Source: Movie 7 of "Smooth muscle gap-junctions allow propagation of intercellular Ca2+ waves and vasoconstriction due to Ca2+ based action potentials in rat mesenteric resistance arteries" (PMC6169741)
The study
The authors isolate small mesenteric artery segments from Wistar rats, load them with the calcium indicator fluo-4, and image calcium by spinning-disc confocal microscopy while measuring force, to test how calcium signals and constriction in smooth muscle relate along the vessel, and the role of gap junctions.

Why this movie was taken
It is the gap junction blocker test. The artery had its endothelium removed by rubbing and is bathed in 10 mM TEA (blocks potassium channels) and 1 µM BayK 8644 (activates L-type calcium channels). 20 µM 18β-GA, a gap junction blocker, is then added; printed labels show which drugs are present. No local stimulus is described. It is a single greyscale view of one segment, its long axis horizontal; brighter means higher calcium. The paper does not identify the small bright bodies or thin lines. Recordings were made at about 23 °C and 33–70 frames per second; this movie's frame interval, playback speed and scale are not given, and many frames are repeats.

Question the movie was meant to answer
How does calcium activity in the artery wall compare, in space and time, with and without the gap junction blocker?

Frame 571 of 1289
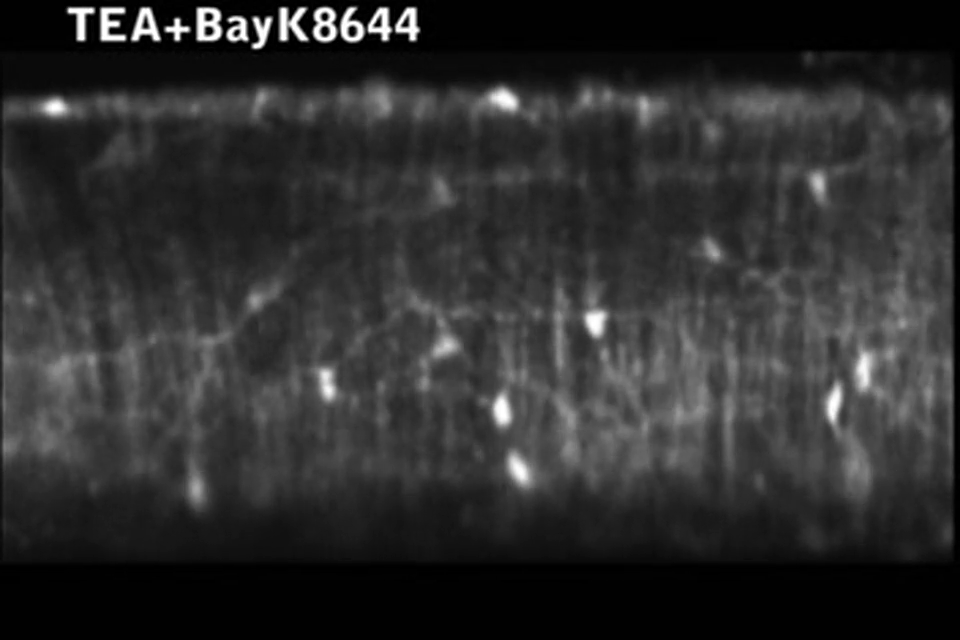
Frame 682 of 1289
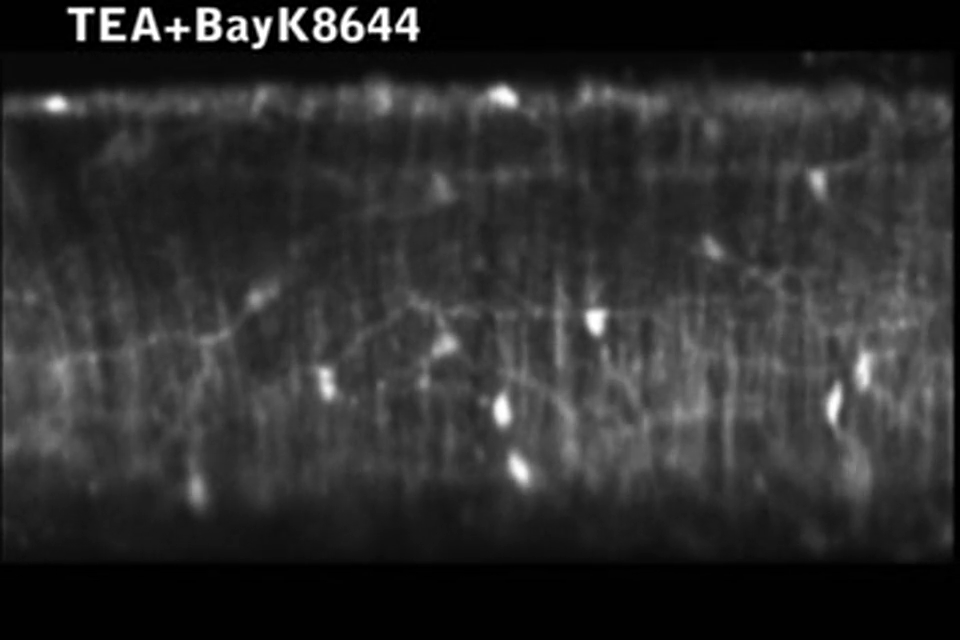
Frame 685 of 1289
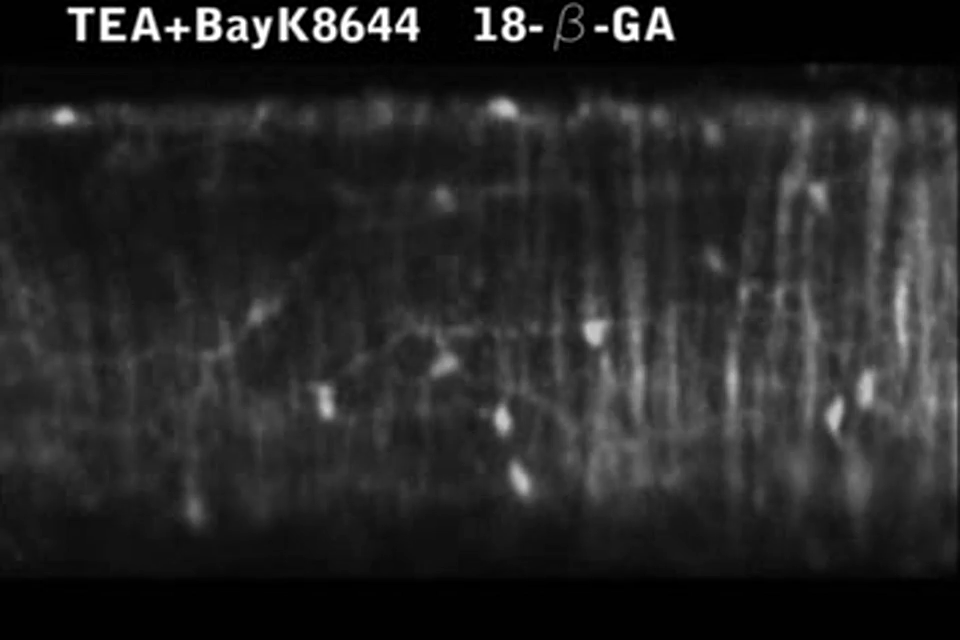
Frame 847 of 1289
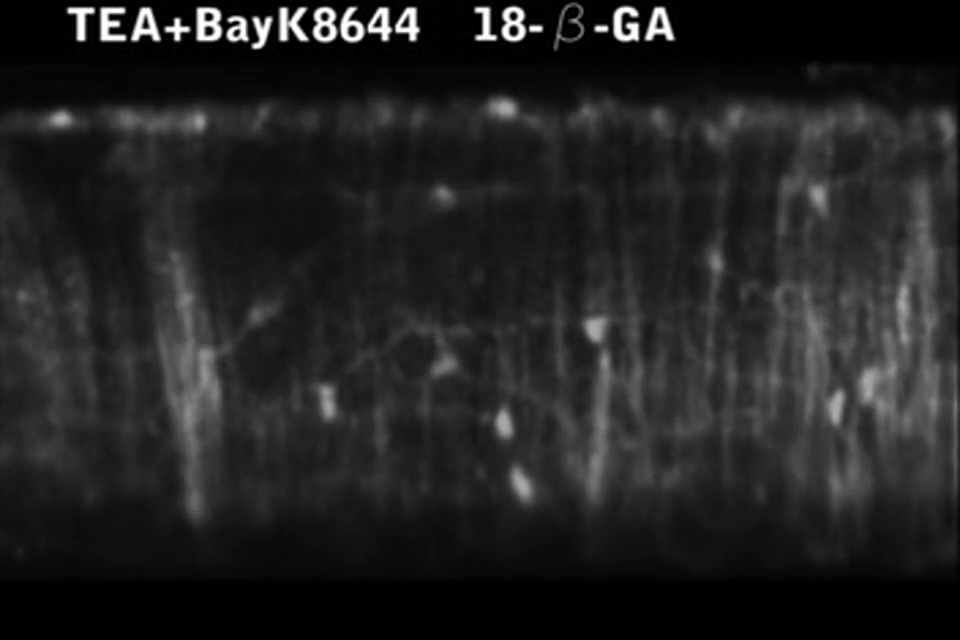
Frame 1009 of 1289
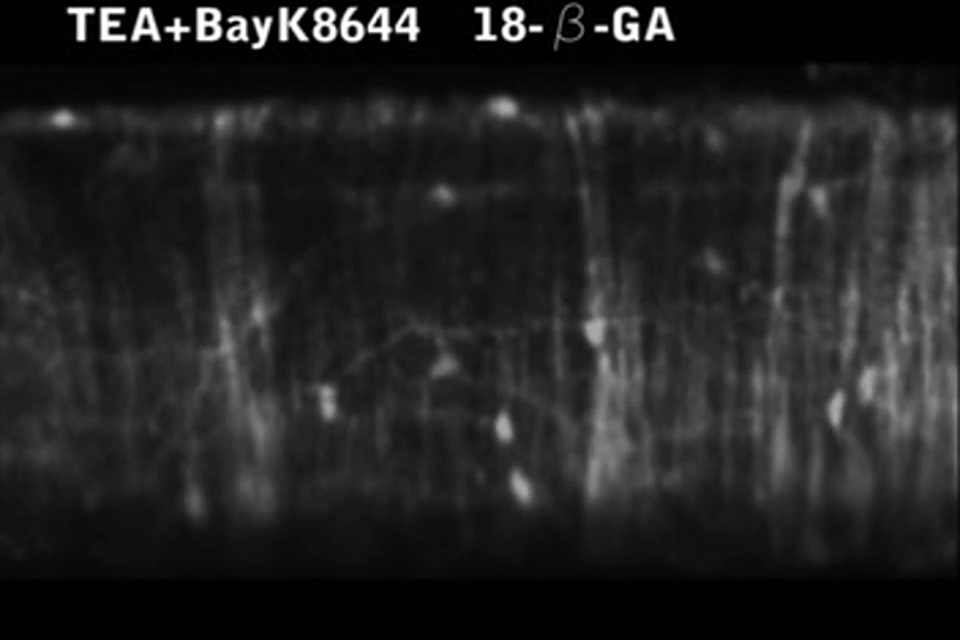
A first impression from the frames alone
Left-hand bands fire one after another, moving rightward, like a very slow, stepwise spread. Seen: the far-left band is lit at 736, a second band to its right at 809, and a third at 993 that meets the second at a sharp border. Each lights largely as a unit, and none of the earlier bands clearly fires again in this span. The steps take tens to nearly two hundred frames, against a few frames for the unblocked wave. The notes describe the bands but not the ordered march. Inference: residual current may bring the next group to threshold very slowly, or a shortening band may stretch and so depolarise its relaxed neighbour (known stretch-sensitive channels in arterial muscle make this possible). The skipped strip between the first two bands argues against simple contact spread, and three events could fall in order by chance.

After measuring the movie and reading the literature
Three uncoupled artery bands fire in order
With gap junctions blocked in one artery, three neighbouring groups of muscle cells light up from left to right over about 13 seconds, but in the paper's longer record of the same artery one of the three firings of the third group comes without the others and one of the three firings of the first group is not followed by them, so triggering of one group by the next is not shown.

The cause of this sequence cannot be settled here: the other seven arteries, the full recording, contraction block and voltage were not available. The observation itself is real, in one artery and one run.

After 18β-GA, three groups of circular muscle cells in the left third fire once each from left to right: at frames 706, 793-796 and 976-979. Each lights within a few frames and fades over about 70 frames. Bands 2 and 3 meet at a sharp border; a dark strip separates bands 1 and 2. One cell just to the right fires at 724, and the strip glows weakly after band 3, so the march is less tidy than it looks.

The paper's line scan of the same recording, Fig. 7B, holds more events. Aligning the bands and the right-hand event at 1189 gives about 21 movie frames per second (inferred), so the steps take about 4 and 9 seconds.

Both of the first reader's refuting signs appear in part. Order: 1 of 3 band 3 firings comes without bands 1 or 2, and 1 of 3 left-band firings is followed by neither. Adjacency: consecutive events in the movie are no more often neighbours than in shuffled data (64 events), although the test finds a simulated march. It has little power for one short run. Stretch is disfavoured: tissue in bands 2 and 3 moves 0.5 px or less before firing, no more than a quiet region.

Several measurements go the other way. The order occurs twice, and the repeat has a chance probability of about 3-10%, or 18% with loose windows. Band 3 follows 2 of 2 band 2 firings and starts at their shared edge. Band 3's two intervals are equal, near 20 s, which suggested its own clock, but it then misses two expected beats and stays silent for 49 s, as band 2 does. A fixed clock is therefore not shown.

I judge separate local firing most likely (about 65%), and a weak, delayed influence through residual junctions the main rival (about 22%). Calcium is seen; electrical coupling is not measured.

The authors already report random spikes of limited spread under the blocker, show bands 1 and 2 as stills and plot the sequence. What is left is a remark on order in one artery. No other movie uses the blocker; the two unblocked ones opened show only full waves. Cross-correlating all bands in the full recordings of all eight arteries would decide it.

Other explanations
1. Residual electrical coupling, giving delayed or biased firing of the neighbour (about 22%). For: order seen in 2 of 3 left-band firings; band 3 follows 2 of 2 band 2 firings and is silent when band 2 is; shared edge; the later left firing in Fig. 7B includes the formerly skipped strip, so coupling may be changing. Against: 1 of 3 band 3 firings is unaccompanied; lags of 4-9 s vary twofold; the dark strip between bands 1 and 2; no ramp in calcium (membrane potential was not measured).
2. Stretch from a contracting neighbour (about 7%). For: tissue is mechanically continuous; band 2 tissue moves 1-3 px after it fires. Against: before firing band 2 tissue moves about 0.2 px, and band 3 about 0.5 px, the same as the non-firing middle region. Movement along the view only; local strain and force were not measured.
3. Drug front or other slow external gradient (about 4%). Against: Fig. 7B places the clip late in the exposure.
4. Imaging artefact (about 2%). Against: sharp local onsets that follow cell shape, with smooth decays.

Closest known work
PMC6169741 (opened; the source): same recording; reports loss of spread and random asynchronous spikes in small groups (n = 8 arteries), and plots this sequence. Left as new: only the remark that three neighbouring bands fired in order, in one artery, with no cause shown.
PMC8517141 (opened at passages around search words): model of coupled smooth muscle oscillators with their own uncoupled frequencies; simulation with a fast sodium current, no artery.
PMC7418934 (opened at passages around search words): action-potential-like spikes in small resistance arteries; the passage read does not treat uncoupled groups.
PMC12076165, PMC4368634 (not opened; abstracts only): uterine models in which coupling organises excitation.

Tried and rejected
Whole-field adjacency shuffle: no excess, but events at the crowded right end merge in the clustering. Patch tracking for stretch: no movement before firing beyond background. Calcium ramp before band 3: none. A steady independent clock for band 3: weakened, because 2 expected beats are missing. Aligning the movie to the earlier run in Fig. 7B: poorer fit, since the large right-hand event at frame 1189 has no partner there; the later run has one. One mismatch remains: the single cell firing at 724 is not clear in Fig. 7B at the aligned time. In the earlier run the left-band event is only a thin part of band 1, so its identity with the movie's band 1 is inferred. Fig. 7B onsets were read by eye, to about 0.5 s.

